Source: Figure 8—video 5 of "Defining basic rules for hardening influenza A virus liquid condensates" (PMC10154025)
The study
The authors infect human lung A549 cells with influenza A virus (PR8). Viral ribonucleoproteins (vRNPs: viral RNA, nucleoprotein NP and polymerase) can gather in cytosolic condensates called viral inclusions. The authors test how temperature, component concentration and interactions between vRNPs affect the inclusions' material properties.

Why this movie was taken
It is part of a coarsening assay, which follows whether touching inclusions merge and round up. The cells stably express GFP-tagged dominant-negative Rab11a (Rab11a-DN; Rab11a is a host protein linked to inclusions), were transfected with mCherry-NP and infected with PR8. At 12 h post-infection they received 5 µM nucleozin, an NP-binding compound, for 10 min before imaging. This is the green channel alone; companion videos show mCherry-NP and the merge. The caption calls green paGFP-NP, but the methods suggest GFP-Rab11a-DN, so its identity is uncertain. The meaning of the drawn box is not stated. One frame per second, clock 00:00:00 to 00:01:59; scale bar 10 µm.

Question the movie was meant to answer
In a nucleozin-treated Rab11a-DN cell, how is the green signal distributed, and how do any puncta behave over two minutes?

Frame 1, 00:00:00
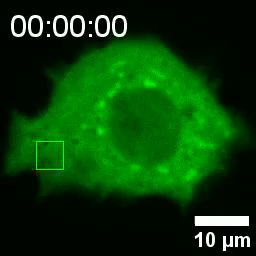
This A549 cell is probably reporting where Rab11a-DN sits, about ten minutes into nucleozin exposure and late in infection. In normal infection, vRNPs assemble in the nucleus, are exported, and bind active Rab11a on recycling-endosome membranes; viral inclusions form where these vRNPs and membranes gather, near ER exit sites. From other work, dominant-negative Rab11a stays largely GDP-bound, does not support inclusions, and leaves NP diffuse in the cytoplasm (PMC6456594). Nucleozin bridges NP molecules into large aggregates (PMC4939526). The experiment therefore asks whether the drug can produce aggregates without functional Rab11a, and whether touching ones fuse and round up like liquid or stay stuck like a gel.

Here most of the labelled protein is spread through the cytoplasm out to the spiky cell margins, and the nucleus is roughly 30% dimmer. In the companion mCherry-NP movie of this cell, NP is instead brighter in the nucleus and forms many small cytoplasmic clumps, so this label is very unlikely to be NP. A smaller pool sits in spots and elongated patches of about 1–3 µm, many lining the nuclear rim. NP is not enriched at the larger ones, and a drug-free Rab11a-DN cell has similar patches, so host membrane is likelier than drug-induced aggregate. In such A549 lines Rab11-DN sits mainly on the trans-Golgi network with some diffuse signal (PMC6456594), which makes that membrane the best candidate. One frame says nothing yet about mobility or fusion.

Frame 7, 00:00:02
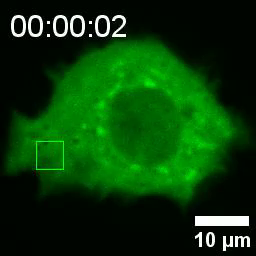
The bright structures hold their places over these two seconds: the patches along the nuclear rim stay where they were, neighbouring spots remain separate, and the diffuse cytoplasmic pool and dim nucleus are unchanged. Slight differences in the outline of the fainter strands above the nucleus are no larger than the flicker between neighbouring frames.

Even this short interval says something about transport. Motors typically carry endosomal vesicles at about 1 µm per second in other cells, so a patch on a sustained run would have shifted by roughly its own length. None of the larger patches does, so they are probably tethered to the perinuclear organelles, or are too large or too enmeshed in the cytoplasm to travel. Either Golgi or endosomal membrane or drug-clumped material would behave this way. The lack of fusion is not yet evidence of a gel, because even liquid droplets must first meet and may need longer to merge.

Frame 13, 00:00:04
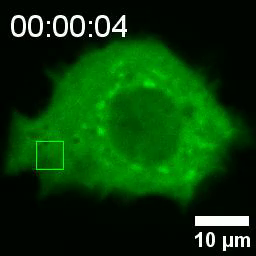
The labelled structures still do not travel, meet or fuse, and the protein stays divided as before between a large cytoplasmic pool and a smaller perinuclear set. The patches seem slightly crisper now, but they gain no area and take up no neighbours, so this is more likely focus or image compression than new recruitment.

The informative point is that shape persists. The patch capping the nucleus, about 2 by 1 µm, and the roughly 3 µm streak along its shoulder remain elongated four seconds into the movie. Small, free liquid droplets are pulled round by surface tension, in many condensates within seconds, so these patches do not look like simple fluid drops. Golgi or endosomal cisternae, whose membranes hold them flat, explain this best; a stiff aggregate could hold such a shape too, but NP is not enriched at these sites in the companion movie. The dark, label-excluding spots in the cytoplasm, probably vacuoles or lipid droplets, also keep their places, so large organelles in general are barely moving on this timescale.

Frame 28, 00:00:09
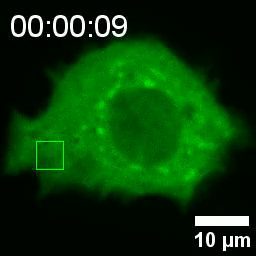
The labelled membranes or aggregates remain anchored around the nucleus for another five seconds, with no directed run, contact or fusion. The beads along the nuclear flank keep their spacing, and the strands over the nucleus keep their slanted course. The patch capping the nucleus looks more compact at 9 s, but it was still elongated a second earlier, so this could be image flicker and I would not call it rounding.

Stable patches need not contain stationary molecules. A soluble protein the size of GFP-Rab11a diffuses several micrometres in a second in other cells, so the cytosolic pool could be exchanging continuously with these sites while their brightness stays steady. Bleaching and recovery would be needed to test that. What the movie shows is that the structures as wholes are confined, probably by attachment to organelles or the cytoskeleton, which also limits their chances of meeting. The absence of fusion therefore still cannot tell us whether they are fluid or stiff.

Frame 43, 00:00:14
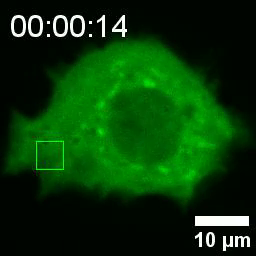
The labelled structures stay where they were for another five seconds, and none meets or merges with a neighbour. The patch capping the nucleus is clearly elongated again, so its compact look at 9 s was flicker rather than rounding.

The distances help explain the lack of encounters. The two brightest beads along the nuclear flank sit roughly 5 µm apart. In other cells, micrometre-sized bodies in crowded cytoplasm often diffuse at only about 0.01 µm² per second or less, so such a gap would probably take many minutes to close without motor transport. That also tempers my earlier notes: crowding alone could hold large structures this still, and tethering is not required.

The better test is the streak on the nuclear shoulder, where signal is already continuous or nearly so. It has stayed elongated for 14 s, which again argues against a freely flowing droplet. A membrane cisterna fits best, since NP is actually low at this site in the companion movie, as it would not be in drug-clumped vRNPs.

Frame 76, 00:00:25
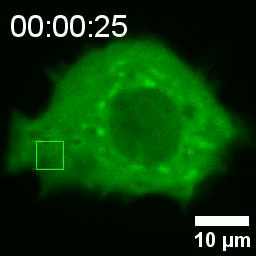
The labelled structures remain in place for another 11 seconds. A small spot lies only about 1–2 µm beyond the tip of the streak on the nuclear shoulder, yet the two stay distinct, and the streak, about 3 µm long, neither shortens nor rounds. The fine strands in the cytoplasm on the far side of the nucleus vary in outline, perhaps through slight bending or focus changes, but none leaves its site.

If the streak were a droplet, failing to relax in 25 s would imply a viscosity-to-surface-tension ratio of roughly 10 s/µm or more. In other work, P granules have ratios of a few s/µm, but frog nucleoli reach tens. I was therefore too quick to treat its shape as strong evidence against a liquid: a viscous one could still look like this. Shape persistence alone mainly excludes a fast-relaxing droplet. The stronger reason to read the streak as a membrane cisterna, rather than any viral condensate, is that NP does not gather there.

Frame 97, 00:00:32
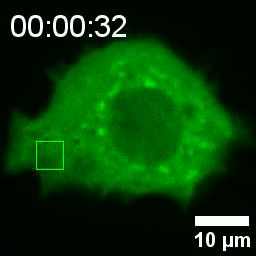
The Rab11a-DN pool, if that is what this channel shows, looks close to steady state. Over these seven seconds the perinuclear patches neither grow nor dissolve, no new spots appear in the diffuse cytoplasm, and the nucleus stays dim. The shoulder streak looks sharper at 32 s but keeps its length and its gap from the spot beyond its tip, so this is probably focus.

If nucleozin were drawing the labelled protein into clumps, the patches should enlarge or new ones appear. Instead the drug seems to clump NP while this label barely follows: the companion movie shows roughly a hundred cytoplasmic NP clumps, and this label is no stronger at them than elsewhere in the cytoplasm. That is what Rab11a-DN should do if it binds vRNPs poorly. In the drug-free Rab11a-DN cell NP is nearly even in the cytoplasm, so the clumps do appear to depend on nucleozin.

One refinement: a fainter spot lies between the two bright flank beads, so the nearest gaps there are about 2 and 3 µm rather than 5, yet nothing closes them.

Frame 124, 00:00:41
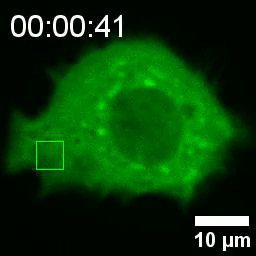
The labelled pool stays at steady state for another nine seconds. The beads, shoulder streak and nuclear cap all keep their sites, and small brightness changes along the streak come and go without shortening or splitting it. The fainter spot between the two flank beads also persists. Liquid droplets can coarsen without touching, as small ones lose molecules to larger neighbours, but that is often slower than this, so its survival is only weak evidence against a liquid.

The boxed cytoplasm, well away from the nucleus, contains only diffuse signal, with no resolvable spot entering or forming. In the companion movie the same box holds an elongated NP aggregate of about 2 by 1 µm, probably the reason it was drawn. This label is not raised over that aggregate. Nucleozin-clumped NP therefore does not carry visible Rab11a-DN with it, which fits the mutant failing to bind vRNPs and makes the perinuclear patches more likely host membranes than viral aggregates.

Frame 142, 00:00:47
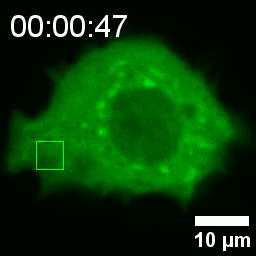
The labelled structures stay confined for another six seconds, but an unlabelled organelle nearby begins to move. The nuclear cap, the flank beads and the fainter spot between them keep their sites. In contrast, the dark, label-excluding spot between the boxed region and the lower flank bead, fixed since the start, loses much of its contrast from about 44 s and starts to leave its place. If it is a vacuole or lipid droplet, it is being displaced or is shifting partly out of the plane, while the dark spot right beside the lower bead stays put.

The shoulder streak now looks unevenly bright, as if made of two or more segments. It had a similar look at 43 s and was smoother again in between, so this is not a droplet breaking up. It may instead mean that the streak is a row of small structures lying too close together to resolve, such as vesicles, tubules or Golgi elements along the nuclear edge. That weakens my viscosity estimate at 25 s, which assumed one continuous body. Membrane-bound neighbours would stay side by side without merging, since they need fusion machinery.

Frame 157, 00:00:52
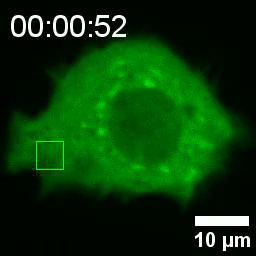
The main perinuclear structures neither travel nor merge, while the unlabelled organelle between the boxed region and the lower flank bead keeps drifting. By 52 s its faint dark outline lies roughly 0.7 µm from where it sat until 44 s. The shoulder streak is again a fairly smooth band of about the same length, so the segmented look at 47 s was too close to flicker to weigh heavily, and whether the streak is one body or several remains open.

One faint change in the label may also be real: from about 50 s, weak signal appears in the roughly 3 µm gap between the lower flank bead and the small spot farther out in the cytoplasm. The two do not move closer and neither visibly loses material, so this is not fusion. It could be a thin membrane tubule or small vesicle drifting into focus, which would suit host endosomal membrane, but it is near the noise level. Small carriers could thus be moving below what this channel resolves, even while the larger patches stay put.

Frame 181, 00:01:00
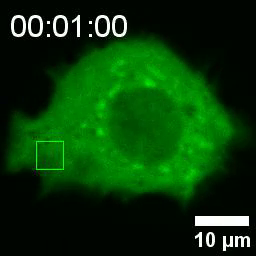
The labelled perinuclear structures are still confined a minute into the movie, and none has travelled or fused. The flank beads, the fainter spot between them and the nuclear cap keep their sites. Above the nucleus, the small spot and the patch beyond it look joined in a hook. A faint arc between them has been visible in most frames since about 50 s and varies only in strength, while its ends stay about 2.2 µm apart. This is more likely a lasting curved membrane element than a merger.

The full minute revises my 14 s note. At 0.01 µm² per second, free bodies would typically wander about 1.5 µm in the image plane by now, whereas these beads have shifted by less than about 0.2 µm. That makes attachment to organelles or cytoskeleton, or caging in a stiff meshwork, more likely than simple crowded diffusion. The unlabelled organelle toward the boxed region shows that the cytoplasm is not locked everywhere: it has now drifted about 1 µm from its starting place. The weak signal I noted beside the lower flank bead faded within a few seconds, so whether it was a tubule or carrier remains unknown.

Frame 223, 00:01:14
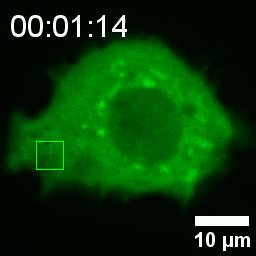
The labelled perinuclear structures stay confined and none fuses, while the unlabelled organelle toward the boxed region finishes its move. By about 66 s its dark outline settles roughly 1.5 µm from its old place, after some 20 s of travel at about 0.07 µm per second. It has held there since. That is well below the 1 µm per second typical of a motor run, so slow drag by moving cytoplasm or a brief, loaded tug is more likely. Its displacement shows that nearby cytoplasm can yield, and that the flank beads are probably held more firmly than crowding alone would hold them.

The streak on the nuclear shoulder looks thinner in some frames near 74 s, but it stays about 3 µm long and 1 µm wide on average, and the gap to the spot beyond its tip does not fill. This is therefore frame-to-frame variation rather than stretching or relaxation.

The hook above the nucleus keeps its faint arc and its two ends stay the same distance apart. The flank beads and nuclear cap hold their sites, and the boxed cytoplasm remains diffuse, so there is still no sign of new aggregation of this label.

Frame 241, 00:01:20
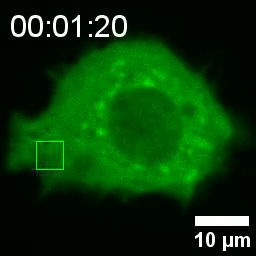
The labelled perinuclear structures remain confined and unfused, though two of them become harder to tell apart. On the flank, the upper bead and the fainter spot below it blur into one elongated body from about 76 to 80 s. Their centres sit only about 2 µm apart and the two do not draw together, so this is more likely a slight change in focus or resolution than fusion.

The slanted strand over the nucleus, roughly 3 µm long, shortens by no more than about 0.3 µm and does not thicken, so it gives no sign of a relaxing droplet. The shoulder streak is beaded at 77 s and faint at 80 s but keeps its length.

In the cytoplasm on the far side of the nucleus, a bright spot sits beside two small dark areas that exclude the label. Together they can look like a ring, but a closed rim is not resolved. A labelled membrane next to unlabelled organelles explains this as well as an endosome with an unlabelled lumen would.

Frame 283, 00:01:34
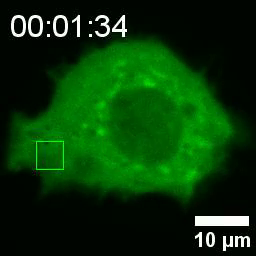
The labelled perinuclear structures stay confined for another 14 seconds, with no lasting merger. On the flank, the upper bead and the fainter spot below it, blurred together at 80 s, separate again from about 81 to 84 s and stand clearly apart by 86 s. Their reopening at the same spacing shows that they never fused.

The shoulder streak keeps its course, still separate from the spot beyond its tip. The slanted strand over the nucleus keeps about the same length, 3 µm, so it neither draws up into a round body as a relaxing droplet would, nor extends. The whole cell has become a few percent dimmer since about 72 s, patches and diffuse pool together. A shared change like that points to focus or image quality rather than label leaving particular structures.

On the far side of the nucleus, the bright spot still lies beside small label-excluding areas, which can suggest a ring but do not resolve one. The boxed cytoplasm remains diffuse, with no new clumping of this label.

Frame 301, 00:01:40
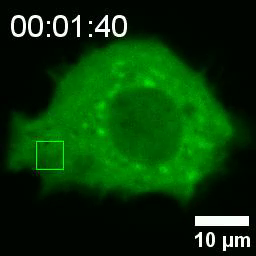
The labelled structures stay confined for another six seconds, and the flank beads, the fainter spot between them and the nuclear cap remain separate. Above the nucleus, the spot and the patch beyond it are still linked along one side by a faint arc, clear from about 97 s to 100 s, in the same hook seen at 54 and 60 s. The two ends keep their distance of about 2.2 µm and do not draw together.

A link that keeps the same shape and place suggests a lasting curved element, such as an endosomal tubule or Golgi cisterna with a dimmer middle. Two liquid drops that had touched should instead pull into one rounder body: in the study's drug-free movie of liquid NP inclusions, two touching inclusions become one round spot within about 4 s. The shoulder streak is more beaded by 100 s, but it has alternated between beaded and smooth throughout, so this is not evidence of fragmentation.

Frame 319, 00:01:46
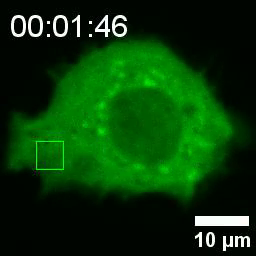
The labelled perinuclear structures stay confined, with no fusion or sustained movement in these six seconds. The flank beads and the fainter spot between them keep their spacing, and the shoulder streak is smooth at 103–104 s and beaded again by 106 s without shortening overall. The curved link above the nucleus persists and its two ends stay apart, as expected for a bent element that is one continuous body.

The small spot out in the cytoplasm beside the lower flank bead dims briefly at 102–103 s and is mostly back by 106 s, in the same place. The dip is no larger than its usual frame-to-frame scatter, so it does not show a vesicle bobbing, or label dissolving and re-forming. The cell as a whole, which had grown a few percent dimmer, is brightening again. Recovery rules out bleaching or loss of label as the full cause and favours focus or image quality.

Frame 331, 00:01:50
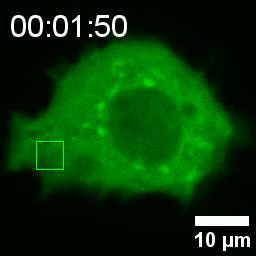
The labelled perinuclear structures stay confined, with no contact or fusion in these four seconds: the two flank beads and the fainter spot between them keep their spacing, and the shoulder streak keeps its length and course. The curved link above the nucleus is still visible at 110 s with its ends apart, as expected for a lasting bent membrane element rather than two drops coalescing.

The small spot beside the lower flank bead and the slanted strand over the nucleus hold their brightness within their normal scatter, so neither is losing or gaining label. There is no sign that label is dissolving into the cytoplasm or gathering at new sites, even though nucleozin-clumped NP fills the same cytoplasm in the companion movie.

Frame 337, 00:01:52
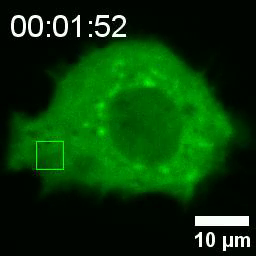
The labelled perinuclear structures stay in place and unfused for another two seconds. The slanted strand over the nucleus and the small spot beside the lower flank bead also keep their positions and brightness, so the label is not exchanging between these sites and the cytoplasm in any net way.

The nuclear cap is still elongated nearly two minutes in, at about 1.8 by 1.2 µm, though a little less so than the 2.1 by 1.1 µm it measured at the start. A small, freely relaxing droplet should have become round long before this, but a slow one might not have, and the cap lies pressed against the nucleus, so a viscosity estimate would not be safe. Since NP is not enriched there in the companion movie, a Golgi or endosomal cisterna along the nucleus is a better explanation than a viral inclusion, fluid or stiffened.

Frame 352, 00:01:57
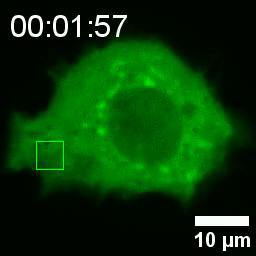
The labelled pool ends nearly two minutes as it began: mostly diffuse in the cytoplasm, with a small set of confined perinuclear structures. The two flank beads and the fainter spot between them are distinct in a row at 117 s, so no neighbours there have merged. The hook above the nucleus is still visible at 116–117 s, and the shoulder streak keeps its length and its gap from the spot beyond its tip. Such lasting shapes suit membrane elements better than drops rounding up.

The nuclear cap looks compact and roughly triangular from 113 s. Its slight loss of elongation has built up gradually, but slow reorientation or a small focus change could produce it as easily as slow relaxation.

Without a clear, lasting contact between two bodies, this channel cannot say whether nucleozin has hardened viral inclusions. The companion movie speaks to that: the NP aggregate in the box, which does not carry this label, has stayed elongated for the whole period instead of rounding.

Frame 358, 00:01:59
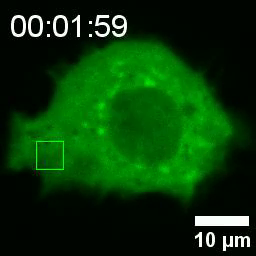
The labelled protein ends the movie in the same steady state, with no fusion, directed run or new aggregate in these last two seconds. The flank beads and the fainter spot between them stay separate, the nuclear cap keeps its compact outline, and the curved element above the nucleus is a little fainter at its middle, within its usual flicker.

Over two minutes, then, most of the label stays diffuse in the cytoplasm and a minority sits at confined perinuclear sites. If it is Rab11a-DN, the simplest reading is a largely cytosolic, GDP-locked Rab with some left on trans-Golgi or endosomal membranes. The stillness cannot be credited to the drug: in the drug-free Rab11a-DN cell the labelled patches are also mostly confined, with a typical net shift near 0.3 µm over two minutes, against about 0.2 µm here. What nucleozin appears to change is NP, which is nearly even in the cytoplasm of that cell and clumped in this one, apart from the labelled membranes.

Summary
In influenza infection, active Rab11a on recycling endosomes normally gathers exported vRNPs into inclusions. From other work, GDP-locked Rab11a-DN does not support this and sits mainly on the trans-Golgi network with some diffuse signal (PMC6456594), and nucleozin bridges NP into aggregates (PMC4939526). Here, about ten minutes into nucleozin, most labelled protein is diffuse in the cytoplasm at 00:00:00 and the nucleus is about 30% dimmer. A minority sits in spots and patches around the nucleus and in the cytoplasm on its far side. NP in the companion movie is instead brighter in the nucleus and clumped in the cytoplasm, so this label is very probably Rab11a-DN.

Through 00:01:59 the main structures keep their sites. Two flank beads and a fainter spot between them stay separate, apart from a blur of the upper two at about 00:01:16–00:01:20 that reopens. The shoulder streak stays about 3 µm long, and the hook above the nucleus keeps its ends about 2.2 µm apart. The clearest movement is of an unlabelled organelle, displaced about 1.5 µm between 00:00:44 and 00:01:06. The patches are most likely trans-Golgi or endosomal membranes, because NP is not enriched at the main ones and similar patches occur without the drug. No lasting fusion or new clumping of this label is visible.

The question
Largely answered for this label. Throughout (00:00:00, 00:00:25, 00:01:59), the signal is mainly diffuse and cytoplasmic, with a weaker nuclear level and a minority in spots and patches. Boxed cytoplasm shows only diffuse signal.

Puncta are confined: the typical net shift over two minutes is about 0.2 µm, the flank beads move less than that, and none shows a sustained run or lasting merger.

This does not mean that nucleozin immobilised them, since patches in the drug-free Rab11a-DN cell are also mostly confined. Nor do these puncta report the material state of viral inclusions. The companion mCherry-NP movie does: NP clumps form apart from this label, and the boxed one stays elongated, about 2 by 1 µm, for two minutes. Two liquid inclusions in the study's drug-free movie of cells without the Rab11a mutant became one round spot within about 4 s of touching. That fits hardened NP aggregates, though it rests on one aggregate here, which does become slightly more compact.

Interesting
1. Nucleozin-clumped NP and Rab11a-DN occupy separate places. NP clumps lie across the cytoplasm and toward the cell margin, and this label is no stronger at them than elsewhere, while the larger labelled patches sit near the nucleus. The drug may therefore gather NP without Rab11a membranes. Confidence is good for this cell. Co-staining for trans-Golgi and transferrin-receptor markers, with and without nucleozin, would identify the patches.

2. An unlabelled, label-excluding organelle between the boxed region and the nucleus stays still until 00:00:44, then drifts about 1.5 µm to a new place by 00:01:06, near 0.07 µm per second, while the flank beads stay put. The cytoplasm is thus not uniformly stiff, and the beads are probably held selectively. Confidence is moderate, because the spot loses contrast as it moves. Lipid-droplet and lysosome dyes with fast z-stacks would test it.

3. Several perinuclear patches become gradually less elongated, including the nuclear cap and the two beneath the nucleus (00:00:25 against 00:01:40), while the rounder lower flank bead does not change. Slow relaxation, membrane reorientation or a small focus drift could cause this. Confidence is low. Volumetric imaging plus bleaching recovery would help distinguish these.

